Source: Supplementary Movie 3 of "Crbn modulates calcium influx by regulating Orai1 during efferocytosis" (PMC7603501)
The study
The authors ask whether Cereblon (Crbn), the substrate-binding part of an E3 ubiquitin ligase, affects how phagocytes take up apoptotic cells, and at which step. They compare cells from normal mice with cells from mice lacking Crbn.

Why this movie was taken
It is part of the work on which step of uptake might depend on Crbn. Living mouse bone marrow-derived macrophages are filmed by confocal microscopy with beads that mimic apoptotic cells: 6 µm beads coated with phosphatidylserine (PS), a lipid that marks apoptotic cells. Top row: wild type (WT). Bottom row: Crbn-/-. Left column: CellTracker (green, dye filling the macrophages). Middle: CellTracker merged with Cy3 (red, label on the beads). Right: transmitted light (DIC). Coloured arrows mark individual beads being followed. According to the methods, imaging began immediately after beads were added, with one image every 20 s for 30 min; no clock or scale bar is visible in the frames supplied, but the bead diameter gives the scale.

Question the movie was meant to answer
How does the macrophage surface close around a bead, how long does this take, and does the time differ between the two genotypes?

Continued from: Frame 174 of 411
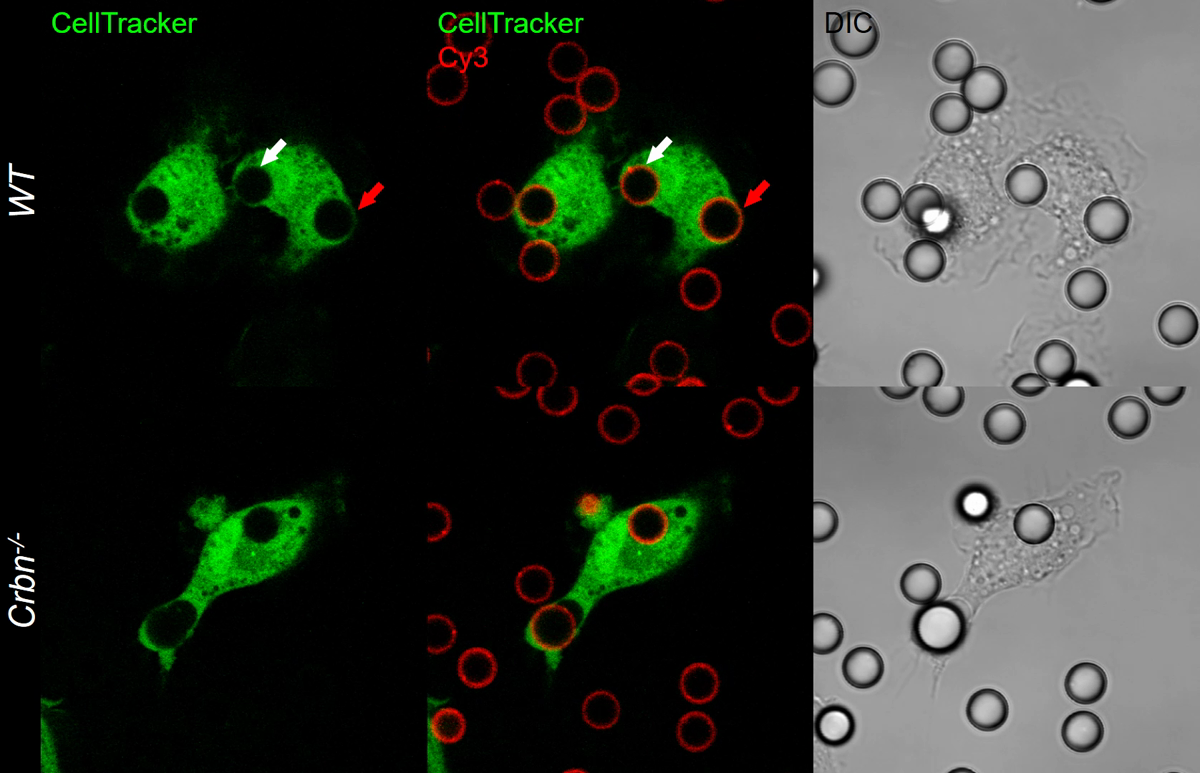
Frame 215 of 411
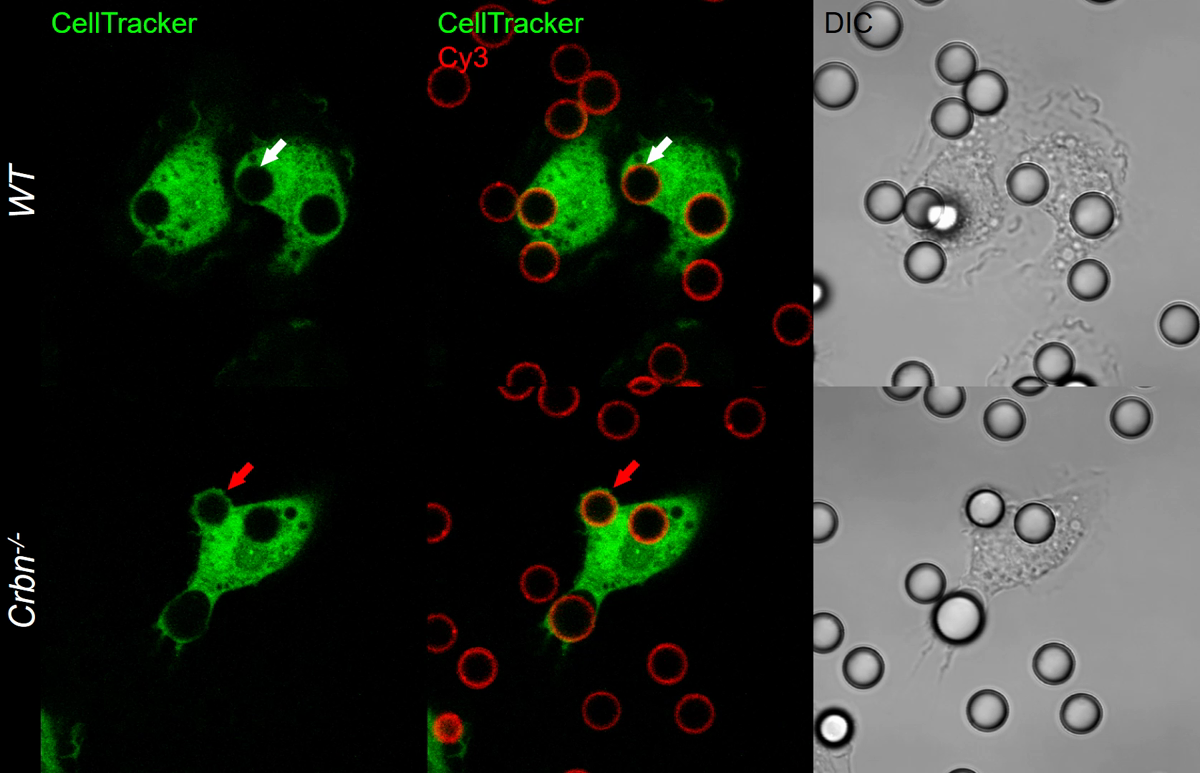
The Crbn-/- macrophage turns its third contact from a supporting tuft into a cup and lowers the bead into it. A hollow CellTracker loop forms first. Then, within about the last minute, the Cy3 cap opens into a ring and the bead's transmitted-light contrast approaches that of free beads. The first bead stays bright, so this is real descent, not refocusing. Actin has probably rearranged from protrusions beneath the bead into a sleeve around its sides; closure above is unseen. The same cell shortens the neck to its first pod, drawing that bead about 3 µm closer, which suggests contraction.

The right WT cell completes its inward pull, moving the outer bead about 2.5 µm as the thin rim refills with cytoplasm, so the earlier thinning was temporary. Its arrow disappears about 12 min after it appeared, against about 8.5 min for the left WT bead and about 6 and 5.5 min for the first two Crbn-/- beads. That hints at faster handling without Crbn, but four tracked beads remain too few for a comparison. The central bead stays marginal.

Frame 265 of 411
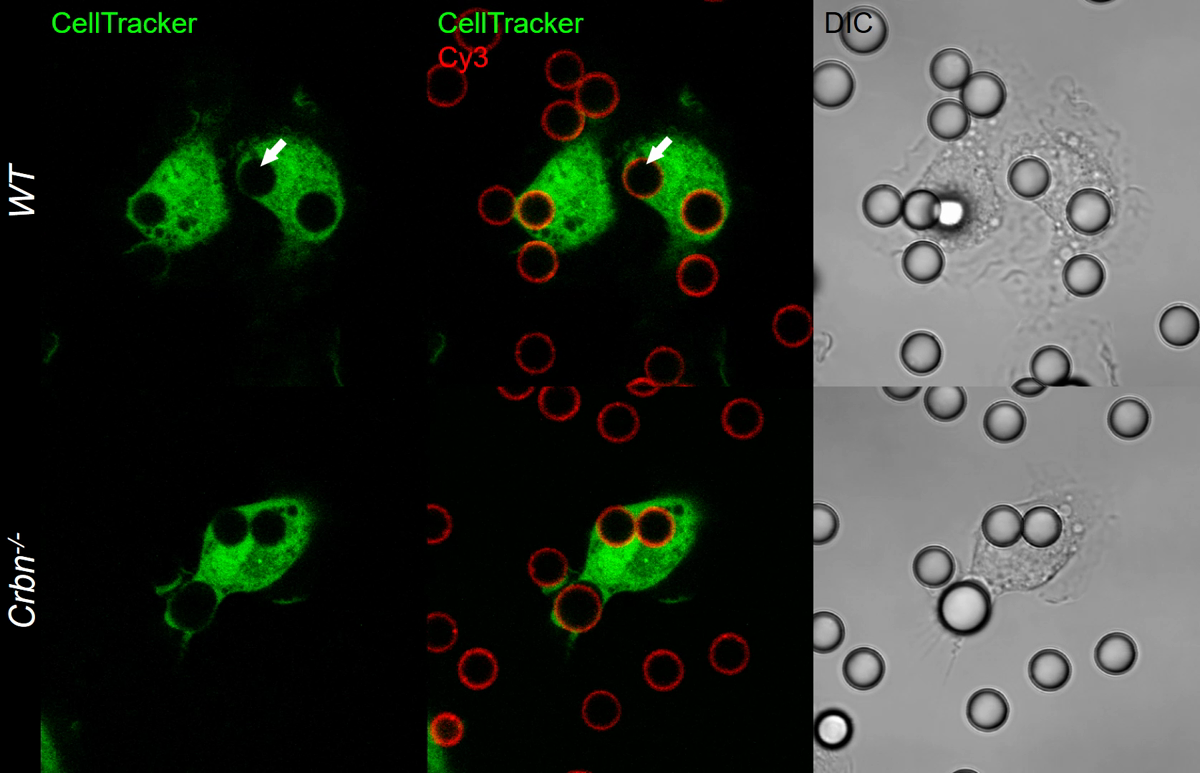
The Crbn-/- macrophage completes the inward phase of its third capture. It carries the bead about 3.5 µm into the body within the first two and a half minutes. The spiky sleeve flattens into a smooth cell margin, probably as protrusive actin gives way to contractile cortex, and the bead comes to rest against the second one. Its outer CellTracker rim thins until it is barely visible, so this bead lies just under the surface, unlike the second. The arrow disappears about 3.5 min after it appeared and 7.5 min after the first processes reached the bead; the left and right WT arrows lasted about 8.5 and 12 min. This suggests faster uptake without Crbn, but sealing is unseen, few beads are tracked, and the interval depends on where it is started. The same cell's first bead is still in its pod at about 19 min, long after its arrow went.

That cell also lifts a neighbouring bead to a Cy3 cap, lowers it again and sends a CellTracker process along it, repeating the third bead's lift and descent without a sleeve so far.

In WT, the central bead stays marginal behind a thin rim, while fine processes from the left cell again reach around its lower bead.

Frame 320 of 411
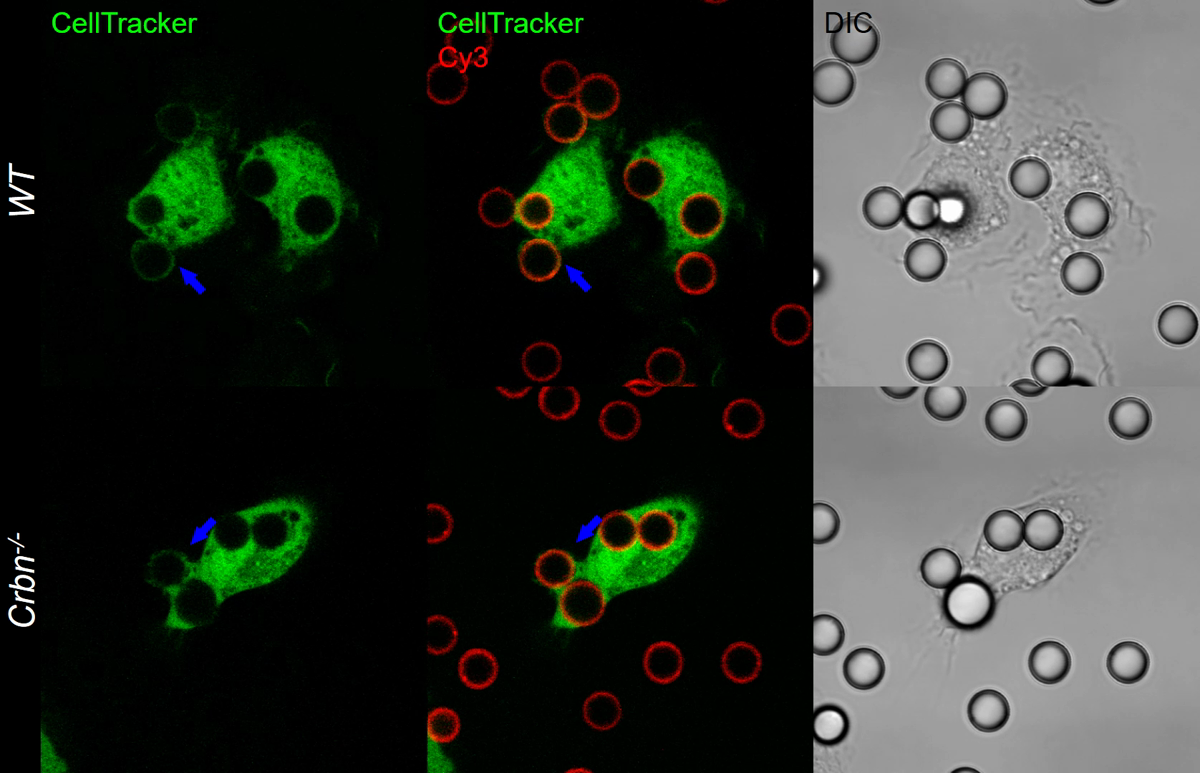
Both genotypes begin fresh captures, and the Crbn-/- macrophage reaches a ring first. Its process beside the neighbouring bead curls into a CellTracker loop and surrounds it in this section within about two minutes. The bead then shifts roughly 1 µm toward the cell while the loop thins and dims, perhaps as protrusive actin disassembles.

The left WT cell's processes now join into a faint, almost complete sleeve around its lower bead. Earlier ruffles there failed to hold it, so capture can follow repeated probing, and first touch is a poor start point for timing. The same cell also sends a faint arc around a bead on its opposite side. Free beads keep their cross-sections, so focus alone is an unlikely explanation. Inside this cell, the first captured bead rises by roughly 1 µm: its Cy3 ring narrows, CellTracker appears across it and its transmitted-light centre brightens, so the cell can still move a bead after drawing it in.

The central WT bead loses its arrow after about 22 min but is still at the margin. Arrow loss therefore need not mean inward transport. Neither new sleeve is shown to be sealed.

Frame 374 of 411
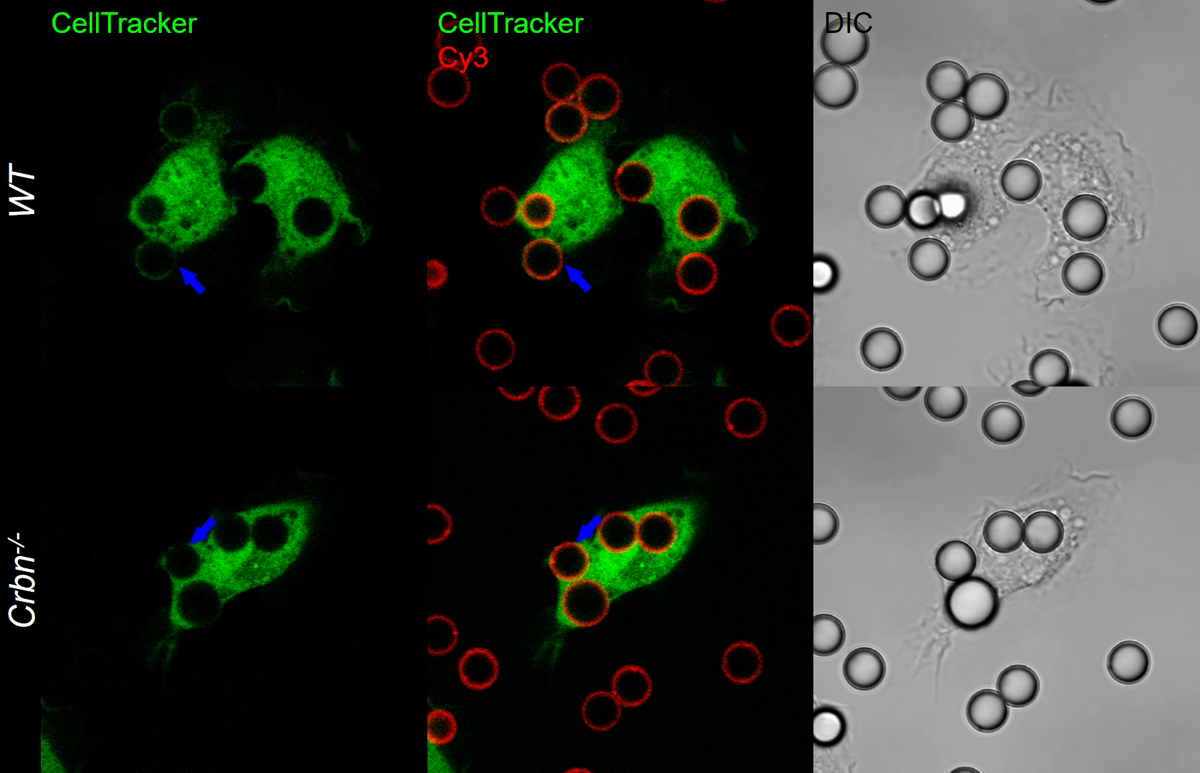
The Crbn-/- macrophage moves its fourth capture from wrapping to inward pulling. The arrowed bead travels about 2.5 µm toward the body over roughly four minutes, at a fairly even pace. Cytoplasm fills in on the cell side, so the bead comes to sit in a hollow of the margin behind a thin outer rim. As with its earlier captures, cortical contraction probably takes over from protrusion. The same cell still grips the substrate with branching fine processes beyond its first pod, which hardly moves.

The left WT cell keeps its lower bead in a faint sleeve with almost no inward movement, while the arc around its opposite bead closes into a nearly complete ring beside new ruffles. The right WT cell spreads toward its neighbour, carrying the central bead about 2 µm outward with its margin. The bead's rim on the side facing the neighbour fades below detection, so the covering there has either become very thin or opened; after more than 20 min this bead is held but not internalised deeply. The two newly arrowed beads fit faster progress without Crbn, but their wrapping began at different times and sealing is unseen.

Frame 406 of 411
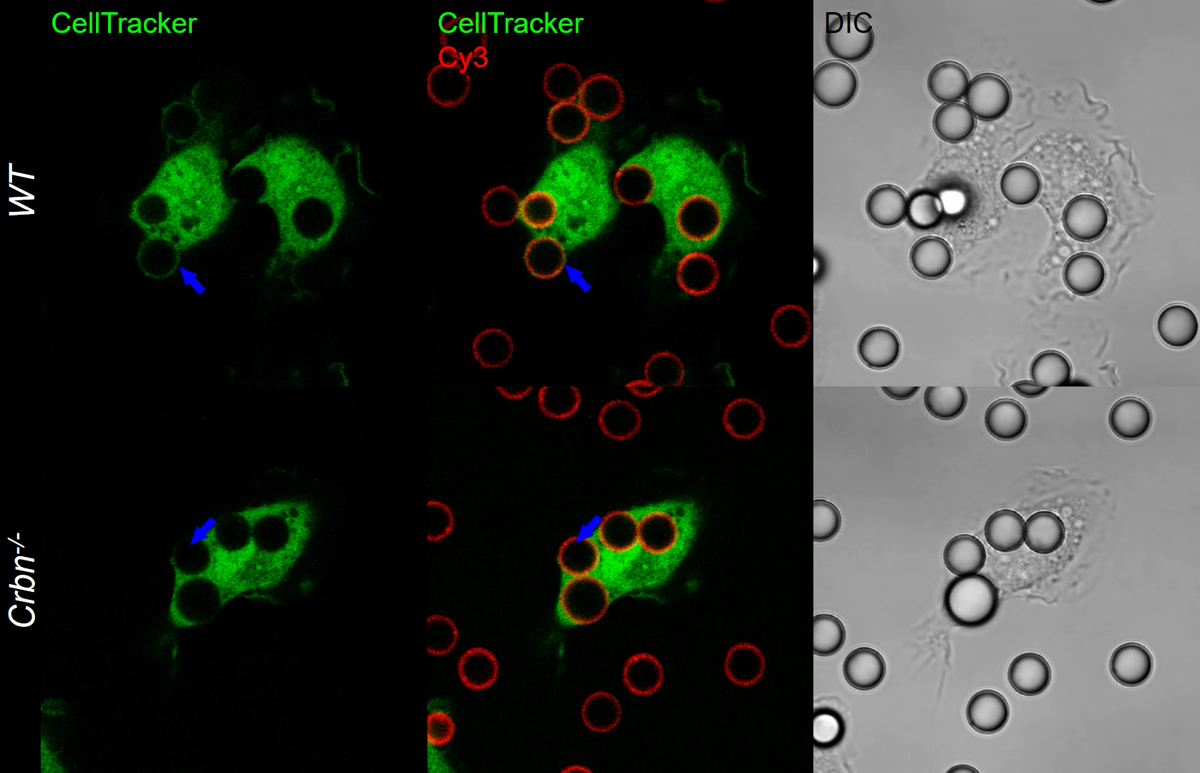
The Crbn-/- macrophage keeps pulling in its fourth capture. The bead moves a further 1.8 µm or so toward the body over this interval of a little over two minutes, without a pause. The cell's other beads move much less, so this is local inward movement, probably by cortical contraction. A thin CellTracker rim remains on the bead's outer side. Meanwhile the cell spreads a ruffled lamella along its opposite flank, so protrusion and retraction run together in different regions.

The left WT cell keeps both faint sleeves but shifts its arrowed bead by less than 0.5 µm. The right WT cell's dye-rich body draws back from its outer margin, while curled ruffles persist beyond it.

Both arrowed beads were at least nearly encircled about six minutes ago, yet only the Crbn-/- bead has moved far inward. This favours a difference after cup formation, but few beads, variable WT captures and unseen sealing leave closure time unsettled.

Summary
From other work, Rac1 drives the membrane around an apoptotic target and RhoA rises briefly before closure (PMC5380344); with antibody-coated targets, myosin-II contributes to closing the cup (PMC8585483). Here both genotypes responded to PS-coated beads by raising thin, CellTracker-filled folds, joining them into a sleeve, smoothing it, then pulling the bead inward with the cell margin, probably by actomyosin contraction. Times use one new image every 20 s. The right WT cell turned opposing ruffles into a sleeve between about 2.5 and 3.5 min and completed its inward pull by about 16 min. The left WT cell wrapped a bead early but drew it in only between about 9 and 12 min. The Crbn-/- cell looped its second bead by about 3 min and had pulled it well into the body by 9 to 10 min. It took in a third bead by about 18 min, then ringed a fourth and was pulling it inward at the end. The central WT bead and the first Crbn-/- bead were held near the margin far longer, so wrapping and inward movement are separable steps.

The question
The movie answers partly. It clearly shows how the surface closes: folds or loops become a close-fitting sleeve, then a smooth rim (frames 33-51 and 101-129). Crbn loss does not prevent this. The authors' arrows, the most consistent clock here, lasted about 6, 5.5 and 3.5 min on three Crbn-/- beads and about 8.5, 12 and more than 21 min on three WT beads; the last pair was still marked at the end. Their Supplementary Movie 2 points the same way (about 3 to 6 min against 12 to 16 min, if timed alike). The difference favours faster uptake without Crbn. The two right-hand steps, wrapping and inward pull, suggest it lies after cup formation, but sealing is never seen in one optical section. Arrow loss is also an uncertain endpoint: the central WT and first Crbn-/- beads lost theirs while still near the margin. There are only two main WT cells and one Crbn-/- cell.

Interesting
First, the beads differ in size. The first Crbn-/- bead has a Cy3 ring about a fifth wider than free beads (frames 129, 265), and the right WT bead is about a tenth wider (frames 129, 265); a section cannot exceed a bead's diameter. Extra surface to cover could slow either capture, and the large Crbn-/- bead stayed longest in its pod. I am fairly sure of the sizes, unsure of the effect; size-sorted beads would test it.

Second, both genotypes lifted beads and then lowered them. The Crbn-/- cell raised its third bead on a tuft before lowering it into a cup (frames 174-215), and the left WT cell raised two beads on its folds (frames 24-29 and 42-47) that later came down without lasting sleeves at that stage. Lifting may expose more PS to receptors or test adhesion. The lifts are fairly certain, their function a guess; three-dimensional imaging of actin with local Rac inhibition could test it.

Third, a bead stuck to the left WT cell's first captured bead followed it inward yet stayed outside without a visible full sleeve (frames 129-406), although the same cell had earlier lifted it. With antibody-coated targets, macrophages can engulf coupled beads together (PMC11596049). Here bead contact may hide PS, or local membrane may be limiting. I am moderately sure it stayed outside; an outside-only bead stain and uptake of preformed bead pairs would test this.

